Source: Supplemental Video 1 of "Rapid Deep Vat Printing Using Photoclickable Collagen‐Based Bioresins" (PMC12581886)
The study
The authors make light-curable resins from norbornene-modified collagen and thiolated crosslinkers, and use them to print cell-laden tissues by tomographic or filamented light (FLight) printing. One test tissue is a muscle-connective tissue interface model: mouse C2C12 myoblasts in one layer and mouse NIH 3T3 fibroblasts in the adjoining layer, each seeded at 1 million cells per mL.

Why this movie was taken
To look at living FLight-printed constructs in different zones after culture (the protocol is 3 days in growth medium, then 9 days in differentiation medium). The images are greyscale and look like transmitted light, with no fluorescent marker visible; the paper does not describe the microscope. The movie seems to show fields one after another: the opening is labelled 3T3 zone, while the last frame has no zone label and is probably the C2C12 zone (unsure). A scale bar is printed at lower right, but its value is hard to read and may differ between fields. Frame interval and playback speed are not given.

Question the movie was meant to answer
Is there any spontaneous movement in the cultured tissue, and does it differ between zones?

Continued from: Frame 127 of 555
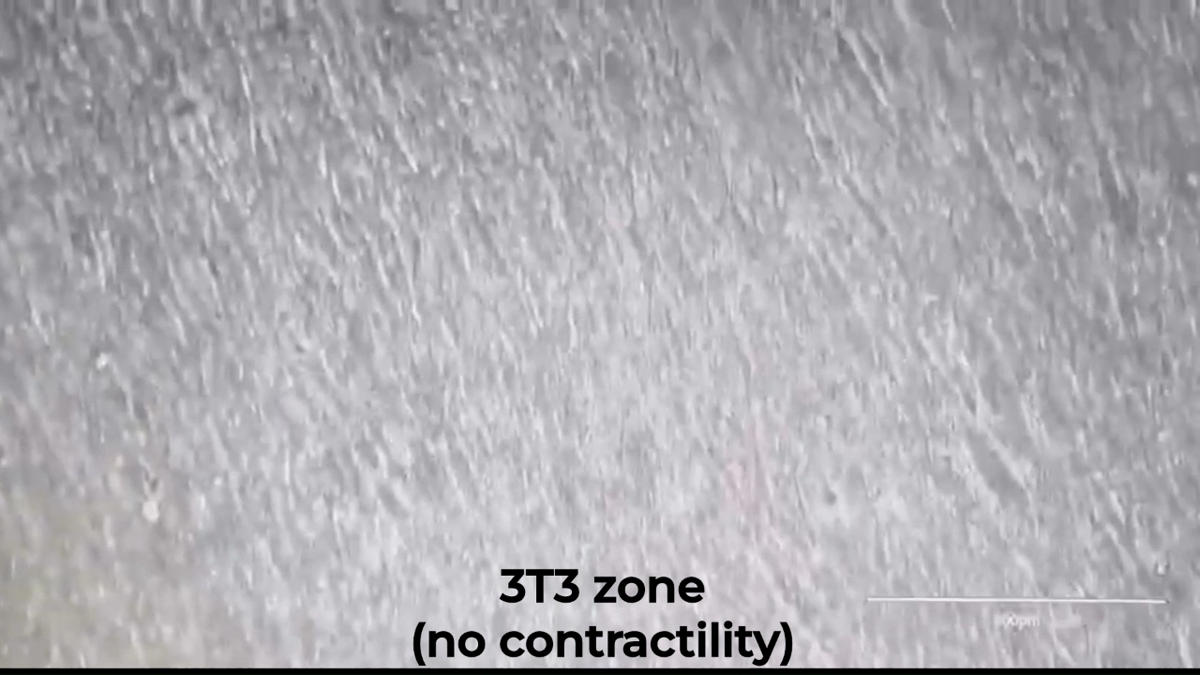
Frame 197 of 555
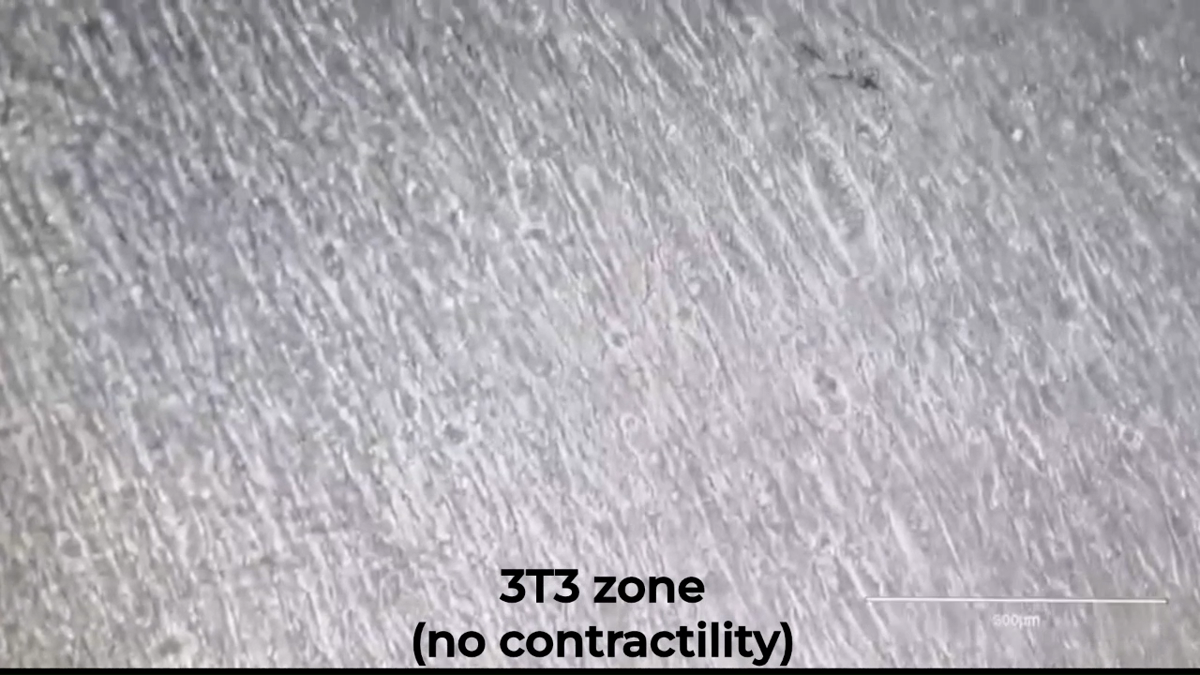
The fibroblast layer as a whole still shows no contraction and is carried a further 1.8 scale bars or so along the same path. Two rounded bodies well apart keep their spacing to within a few percent. Transport is fast at first, slows to about a fifth of that speed, then picks up slightly without recoil, as expected if the stage or construct is being moved. Through the slow phase almost all cells hold their places against their neighbours, fitting cells without sarcomeres. One narrow strip, close to a dark mark that has just entered, may slip along the grain by about half a micrometre for a few frames (if the bar reads 300 µm), but that is near the limit of what can be resolved.

Slowing gives the clearest view yet of this layer: slender fibroblasts lie densely in parallel, tilted across the path, probably having spread along printed filaments. Scattered rounded bodies, possibly dividing, dying or unspread cells, lie among them, so incomplete spreading may not be confined to the earlier pocket.

A long structure with cross-ribs also enters. Its ribs are probably far too coarse for sarcomeres, which repeat every 2 to 3 µm, so a fold or flaw in the gel is likelier than a stray myotube.

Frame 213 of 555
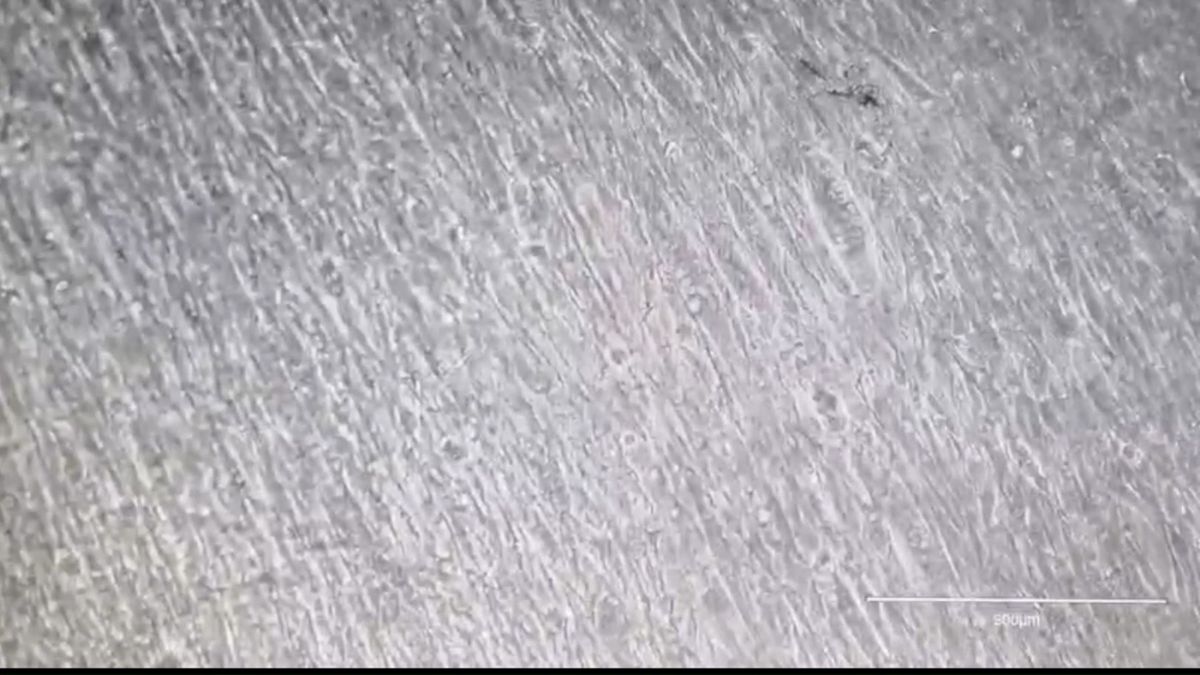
One narrow strip of this tissue twitches while the rest lies still. The view first slides about a twentieth of the scale bar and comes to rest. Then, near frame 207, the dark mark and the slender profiles beside and below it jump about 1 µm along the grain within a frame or two, and slip back over the next three (taking the bar as 300 µm, its likeliest reading). Rounded cells in the centre and on the far side do not follow, to within about 0.3 µm, so a moving stage or camera cannot explain it. Non-muscle actomyosin pulls over minutes to hours; a pull this brief, if playback is anywhere near real time, points to sarcomeres, so the strip is probably the end of a myotube, or gel tugged by one lying beyond the view.

That is unexpected, because the 3T3 caption is still printed at that moment. Muscle cells may cross the interface here, or the caption may be only approximate. One pulse cannot show a rhythm. Away from the strip the control holds: slender fibroblasts share their tilt and show no twitch of their own. The ribs of the ribbed structure lie about 13 µm apart, too coarse for sarcomeres.

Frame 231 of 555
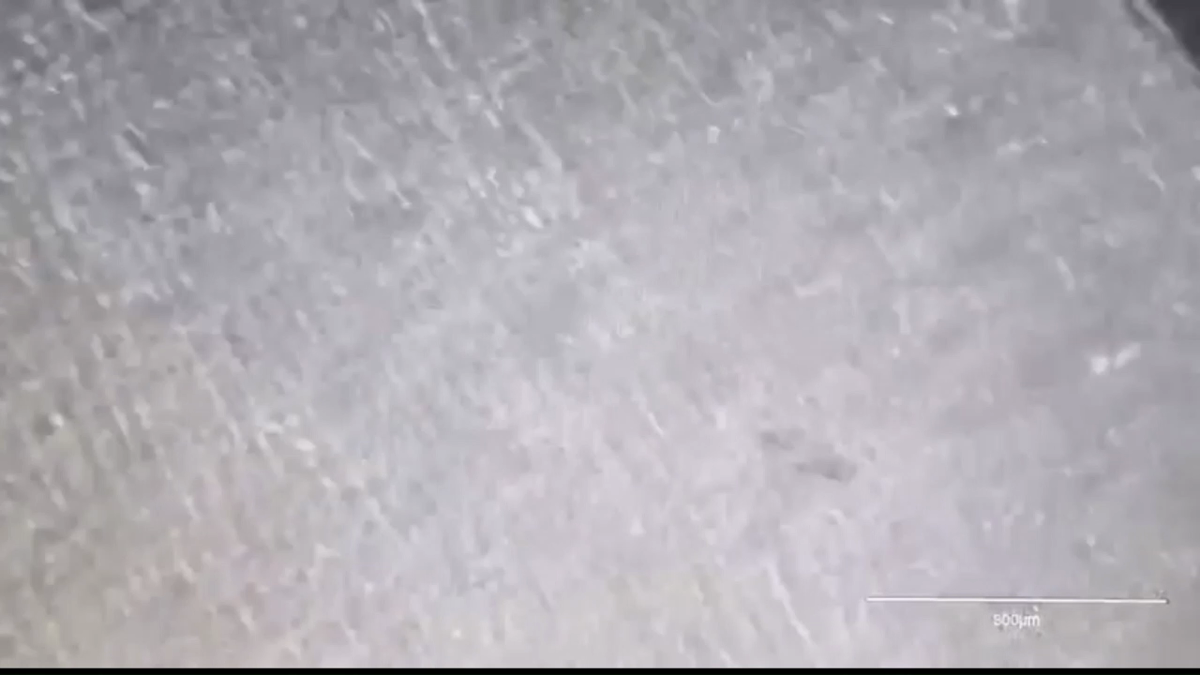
The same strip beside the dark mark twitches again, at frame 219, twelve frames after its first pulse. It jumps about 1 µm along the grain in the same direction, holds for two or three frames and slips back, while rounded and slender cells elsewhere stay put apart from a common slow drift of under 2 µm. A pull that relaxes and repeats in the same place is what I said a twitch should do. It suggests a contracting myotube reaching into this field, with sarcomeres fast enough to shorten and release. The fibroblast-like tissue around it stays quiet, which is the contrast the control was meant to give.

Near frame 230 everything is abruptly carried away, too far for contraction. The dark mark reappears about 1.25 scale bars along, so this is overlapping tissue, moved, with the twitching strip still in or near view. Cells fade into haze at the same moment, which points to changed focus and motion blur, not cell loss or loss of alignment.

A dark wedge now borders the layer, with a bright strand along it running roughly with the grain. It may be the construct's edge, or possibly a boundary toward the other layer.

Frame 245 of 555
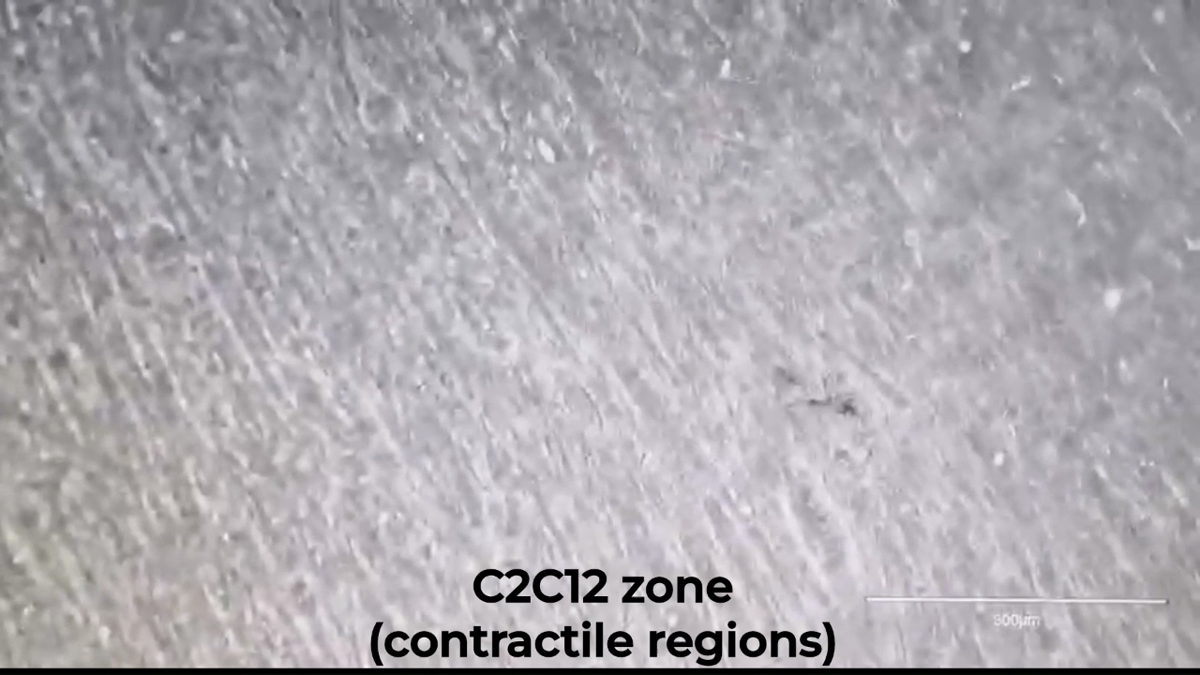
The muscle layer is now in view, as the caption says, but no clear twitch is resolved in this interval. Its dark mark, bright bodies and ring-shaped cell trace back to the start of the interval. The mark is the one that lay beside the twitching strip, so that strip now falls under the C2C12 caption, which supports reading it as muscle rather than fibroblast.

The tissue travels about 0.3 scale bar, mostly early, then returns a little over a quarter of that and nearly stops. These widely separated landmarks move almost equally both ways, so this is repositioning and settling, not shortening. Haze and transport would hide movements of about 1 µm until the last few frames, which are still but shorter than the gap between the strip's earlier pulses.

Improved focus reveals dense, parallel, elongated profiles, some seemingly longer than the fibroblasts. They may be myotubes or aligned myoblasts guided by printed filaments, though gel filaments could look similar, and fusion and sarcomeres cannot be resolved.

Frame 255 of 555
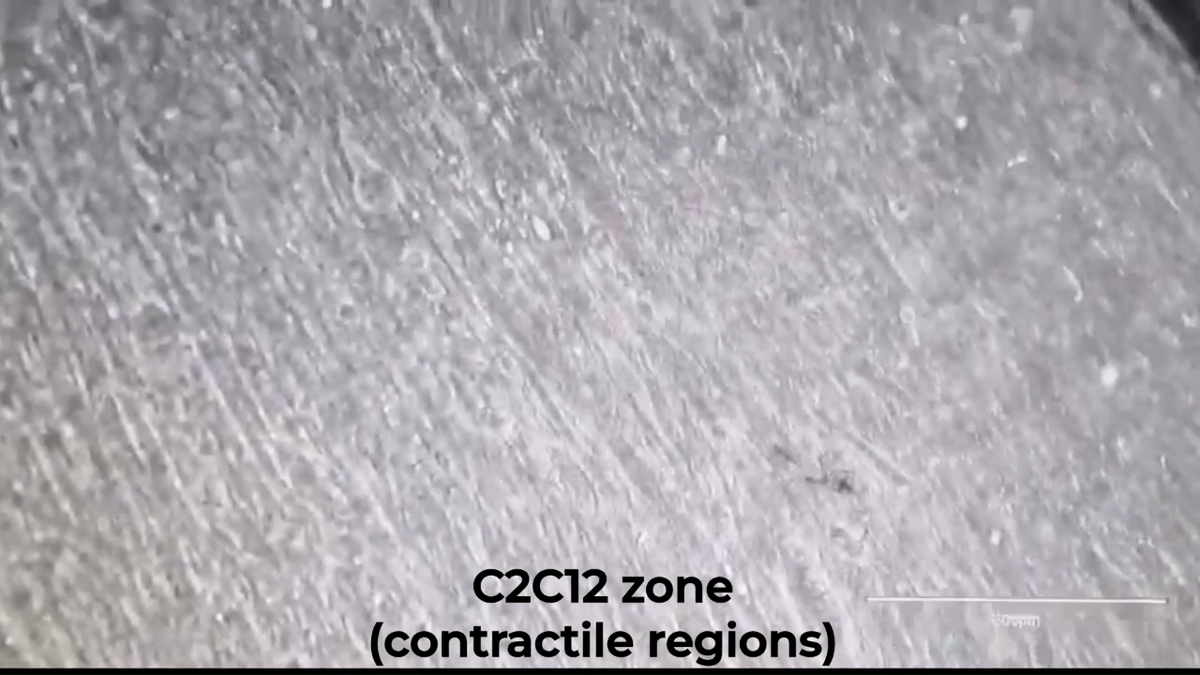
The muscle layer is carried as a block, but underneath that transport a band of it probably twitches. The dark mark, the bright bodies on both sides and the curved cell near the far edge all move about a quarter of the scale bar in one direction, in uneven steps that never reverse, as expected of a moved stage or construct. Against that common motion, a diagonal band following the grain from mid-field to the dark mark slips 1 to 2 µm along its own axis at about frames 246 to 248 and then returns, while most tissue beside the band shifts much less. The sense and size match the earlier pulses beside the mark, and a slip confined to one band cannot come from the stage. Blur makes this pulse less certain than one seen at rest. It would mean that the strip is part of a longer contracting structure, probably a myotube or bundle.

A dark border enters beside the layer as the tissue advances. It is probably the wedge seen at frame 231, and may be the construct's edge. The long, parallel profiles keep their tilt, consistent with guidance by printed filaments.

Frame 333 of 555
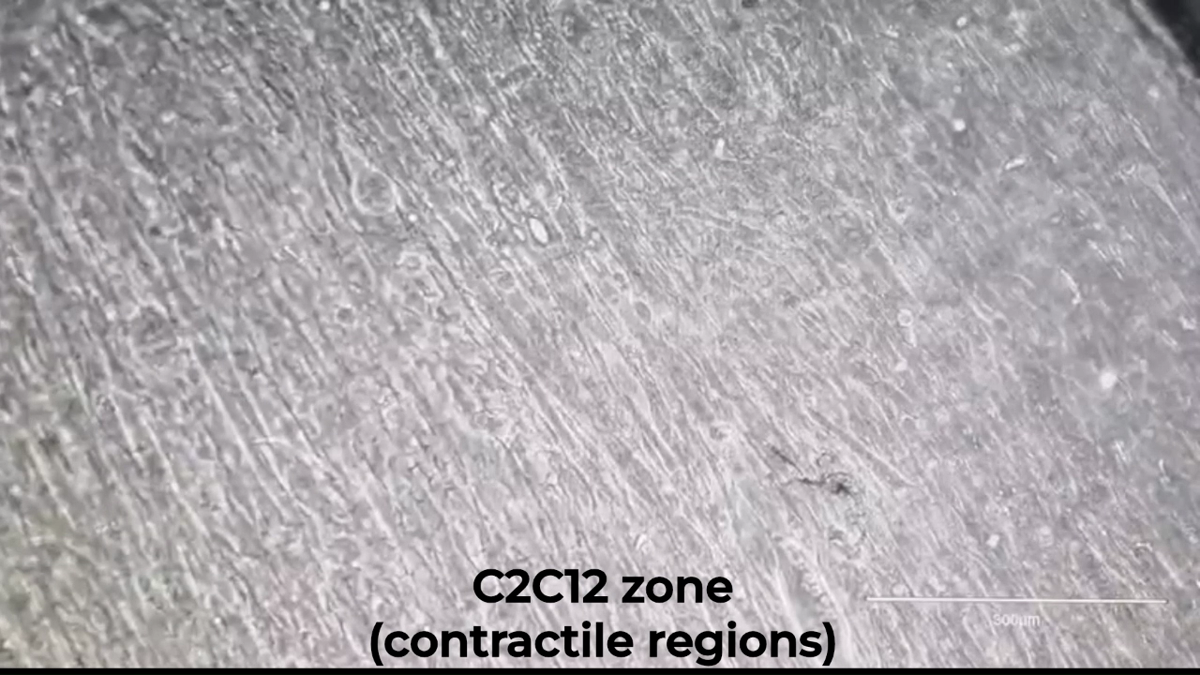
The muscle layer twitches rhythmically. Seven pulses pass through one band of tissue, at about frames 256, 270, 282, 294, 306, 318 and 333, mostly 12 to 15 frames apart. The band follows the grain for about two scale bars, from the margin of the view down to the dark mark. At each pulse its upper part and its middle and lower part move toward each other, together by nearly 4 µm over some 230 µm, so it shortens by close to 2% along its own axis. Shortening takes two or three frames and release about twice as long. The pear-shaped cell and the long profiles beside it stay within about 0.3 µm, so this is local contraction, not drift.

Fast, repeated shortening along the cell axis implies working sarcomeres driven by repeated calcium release, so some of these long profiles are probably fused myotubes; striations and nuclei are not resolved. In other FLight-printed muscle, spontaneous contractions are irregular and shorten it by about 3% (PMC12510276).

Separately, the whole tissue shifts about 7 µm and settles back by half before frame 270. The printed bar stays put, so the stage or construct moved. Many profiles outside the band lie quiet; they may be unfused, immature or not firing.

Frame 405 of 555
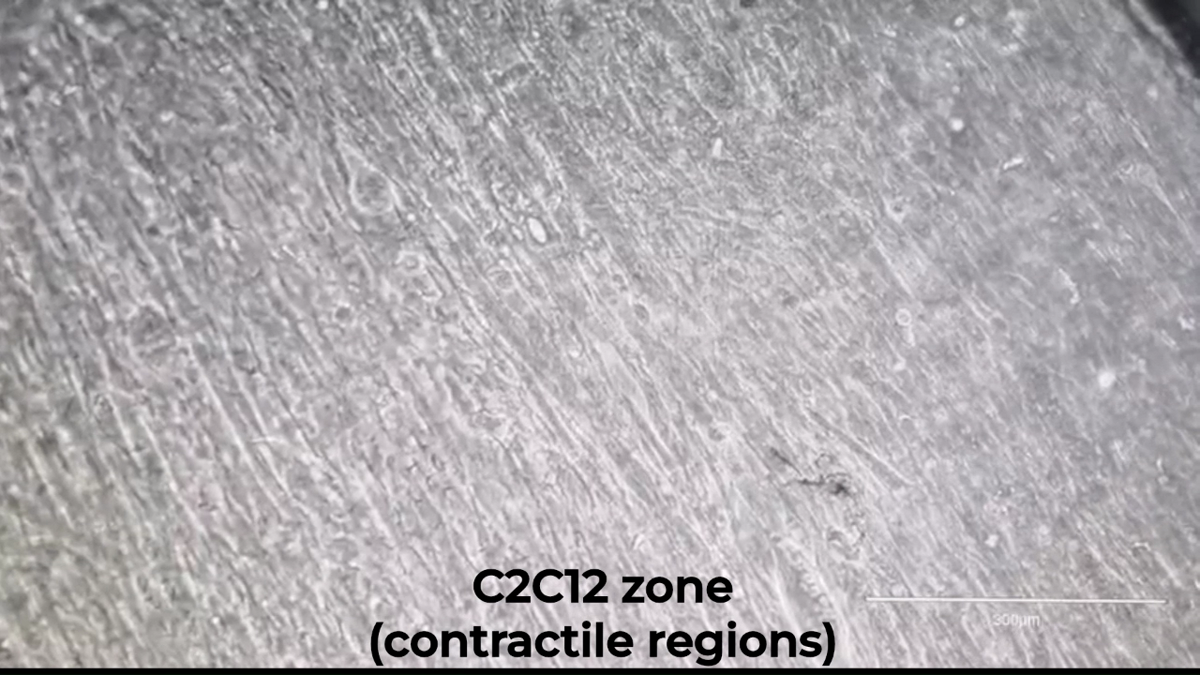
The contracting band keeps beating, a little more slowly. It relaxes from its pulse at frame 333 and shortens again at about frames 346, 365, 380 and 398, now 13 to 19 frames apart. The same two parts approach each other by about 4 µm and the dark mark at the lower end is tugged by about 1 µm each time. The pear-shaped cell and the bright oval cell, which lie outside this band, hold still to within about 0.3 µm. The muscle zone therefore differs from most of the tissue captioned 3T3: it contains a structure that shortens and releases repeatedly without any stimulus that is described.

The uneven gaps suggest self-generated activity rather than outside pacing. In myotubes, that usually means spontaneous membrane depolarisation releasing calcium from the sarcoplasmic reticulum; this movie has no calcium or voltage reporter, so that step is a guess. Contraction stays confined to one band, so neighbouring profiles are not electrically or mechanically recruited, or cannot yet contract.

From about frame 393 the whole view also jostles sideways by 1 µm or so, across the grain, while the printed bar holds. That is handling of the stage or construct, not muscle.

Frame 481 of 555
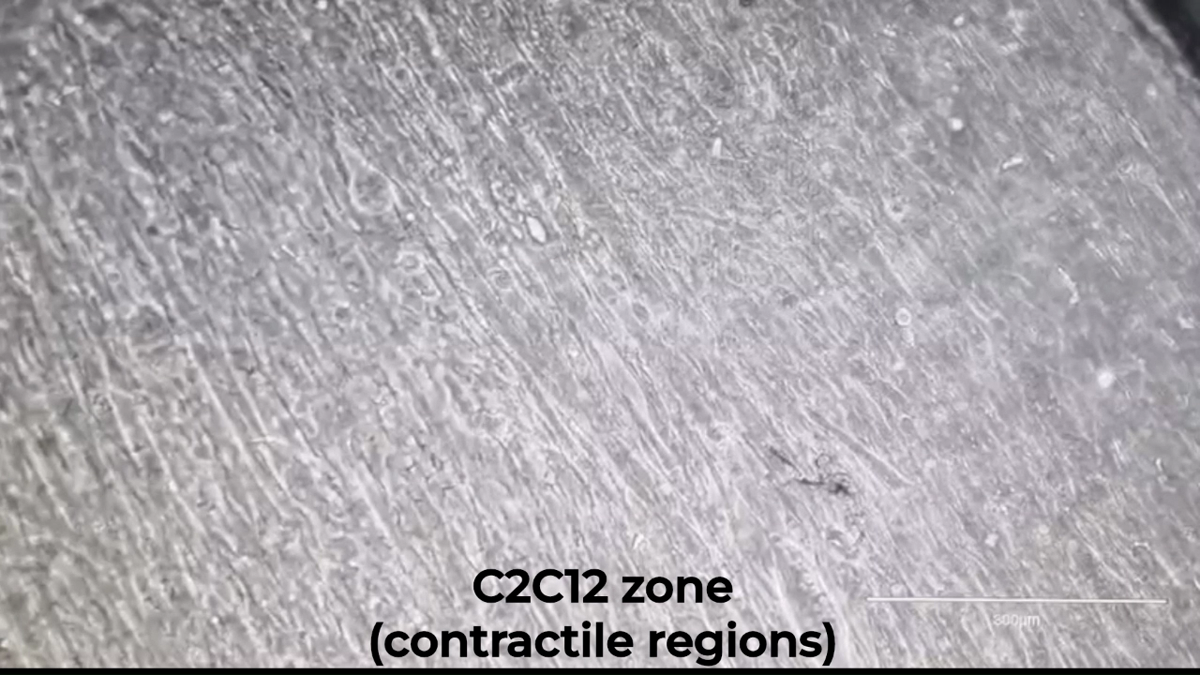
A second contracting band wakes up beside the first. At frame 408 tissue running past the bright oval cell suddenly shortens, although it had shown almost no pulses of its own before, and it fires again at about frames 438, 457 and 471. Its gaps shrink from 30 to 19 to 14 frames, as if it were warming up. Its two ends move toward each other by nearly 4 µm over about 80 µm, converging just above the oval cell, which is carried along. The first band keeps its own rhythm, at about frames 418, 434, 451 and 469. Two neighbours with different timing are probably separate myotubes or bundles, electrically uncoupled, and a shared external pacemaker becomes unlikely.

Until about frame 438 the whole view also jerks sideways by up to 3 or 4 µm, ending about 2 µm off. The printed bar hardly moves and the jerks cross the grain, so the stage or construct was disturbed. The second band starts during this disturbance; stretch may have triggered it, but the timing could be chance.

The pear-shaped cell and the profiles beside it take part only in the common jerks.

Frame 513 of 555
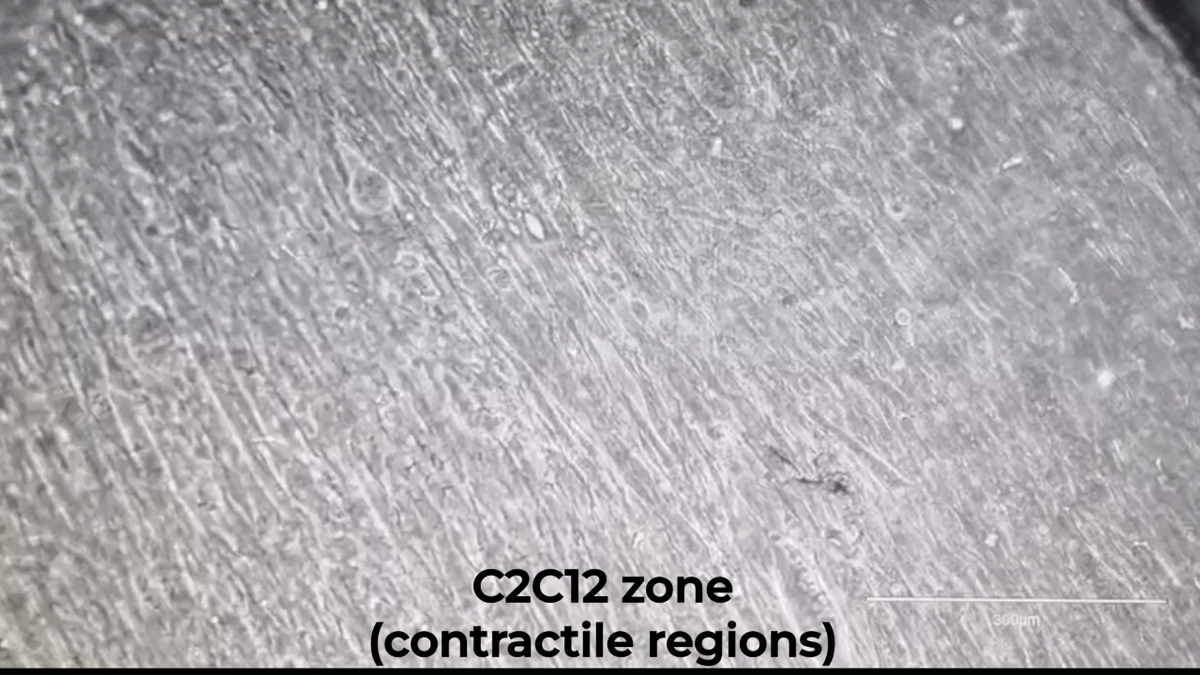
Both bands go on beating, each at its own pace. The first shortens at about frames 484 and 499 and begins another pulse at the end. The second is now faster, at about frames 483, 492, 502 and 513, only 9 to 11 frames apart at the last. Each of its pulses carries the bright oval cell 2 to 3 µm along the grain and lets it return within three or four frames. The cell keeps its shape, so it is probably a passenger pulled by the myotube beside it. The dark mark follows the first band instead, by about 1 µm. The pear-shaped cell farther up the layer stays within about half a micrometre.

The two nearly coincide once, at frames 483 and 484, then separate again, so they are not locked together. The second band has quickened since it started, which would fit rising excitability or easier calcium release, though nothing here reports either. Both bands return close to their resting length after each pulse: these are brief twitches, not sustained shortening, so comparing frames between pulses would make this tissue look still. A faint tint near the oval cell does not move with it and is only compression.

